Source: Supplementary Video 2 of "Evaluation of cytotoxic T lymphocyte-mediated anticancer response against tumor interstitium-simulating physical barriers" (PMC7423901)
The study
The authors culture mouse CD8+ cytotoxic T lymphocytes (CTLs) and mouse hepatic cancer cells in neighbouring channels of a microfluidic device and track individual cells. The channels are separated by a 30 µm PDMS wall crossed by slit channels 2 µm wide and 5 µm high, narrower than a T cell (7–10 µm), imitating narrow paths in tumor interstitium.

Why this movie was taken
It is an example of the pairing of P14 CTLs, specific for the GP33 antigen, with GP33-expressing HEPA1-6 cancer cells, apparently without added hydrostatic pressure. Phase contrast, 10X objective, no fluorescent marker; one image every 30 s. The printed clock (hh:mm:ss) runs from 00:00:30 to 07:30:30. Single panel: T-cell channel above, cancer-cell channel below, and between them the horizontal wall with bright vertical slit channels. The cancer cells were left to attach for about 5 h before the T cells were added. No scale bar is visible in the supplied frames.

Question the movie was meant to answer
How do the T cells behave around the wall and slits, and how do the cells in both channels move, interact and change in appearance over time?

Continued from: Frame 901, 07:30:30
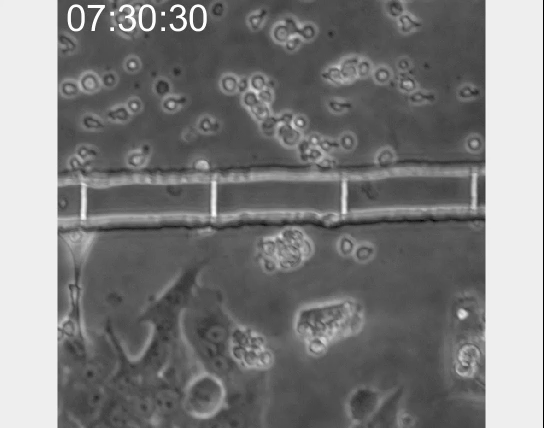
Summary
P14 CTLs crawl by actin-driven protrusion, must squeeze their nuclei through 2 µm slits, and can kill HEPA1-6 cells on which they recognise GP33. One CTL is already inside slit two at 00:00:30. About fourteen passages follow through the four visible slits: seven at slit two, four at slit three, two at slit one and one at slit four. In each, the slit is occupied, usually for 3–19 minutes, and then clears with a body at its exit. Other CTLs insert and withdraw, or probe only a slit's upper part. Beyond the wall some CTLs settle on cancer cells, while others follow the wall, reverse or switch targets.

Cancer cells stay spread for hours, and one beside slit one divides (02:02–02:24) after a CTL entered its foot. The isolated cell's margin collapses into a blebbed knot at 04:44–04:50. The wall-hugging cell, contacted since about 00:08 and by about six CTLs from 04:45, collapses at 05:52–05:56, becomes a blebbed mass by 06:44 and never respreads. Beside the sheet, a cell contracts at 05:42–05:43, rounds, cleaves at about 06:43, and both daughters and their elongated neighbour collapse at 07:10–07:14. Within the sheet another cell rounds up by 07:10 with a metaphase-like bar. The collapses fit CTL-triggered apoptosis, but nothing here marks death or granule release.

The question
The movie answers much of it. It shows CTLs moving, clustering, lying along the wall and crowding at slit mouths. Passage is visible as a slit dimming from the T-cell side, then clearing as a body emerges (slit two, 06:09–06:28; slit three, 04:15–04:22). Reversal is visible too (slit four, 01:08–01:27). Newcomers do not go straight to the nearest target: two from slit three first crawl away, then return by 04:45. Cancer-cell fates diverge: compare the spread wall-hugging cell at 03:30:30, its jagged form at 06:32:30 and its blebbed mass at 07:30:30. CTL killing is probable there, but one movie without death markers, antigen-negative targets or a no-CTL control cannot establish cause, antigen dependence or directed attraction.

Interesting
1. The wall-hugging cell tolerates over five hours of contact, then collapses within minutes, about an hour after two more CTLs joined. In other solid-tumour targets, sublethal hits from several CTLs add up if they come less than about 50 minutes apart [PMC8410835]. I am moderately confident in the delay, less in its cause. Image calcium and caspase-3 reporters while counting contacts, and compare perforin-deficient CTLs.

2. Two daughters and their neighbour collapse together less than half an hour after cleavage. A CTL had sat on the neighbour's tip at 04:18–04:58, and a small round body, possibly a CTL, lay on it from 06:28. Delayed killing, failed mitosis, or secreted interferon-γ or TNF could explain this. My confidence in any one is low. Label CTLs and cancer-cell chromatin, block the cytokines, and run cancer cells alone.

3. Insertion into a slit is often reversible, and completed passages vary about sixfold in duration. Nuclear stiffness or orientation may set who passes, while chains to the wall may reflect cell–cell adhesion through LFA-1 and ICAM-1. I am confident of the variation, unsure of the mechanism. Label nuclei, alter lamin A/C, block LFA-1, and vary slit width.

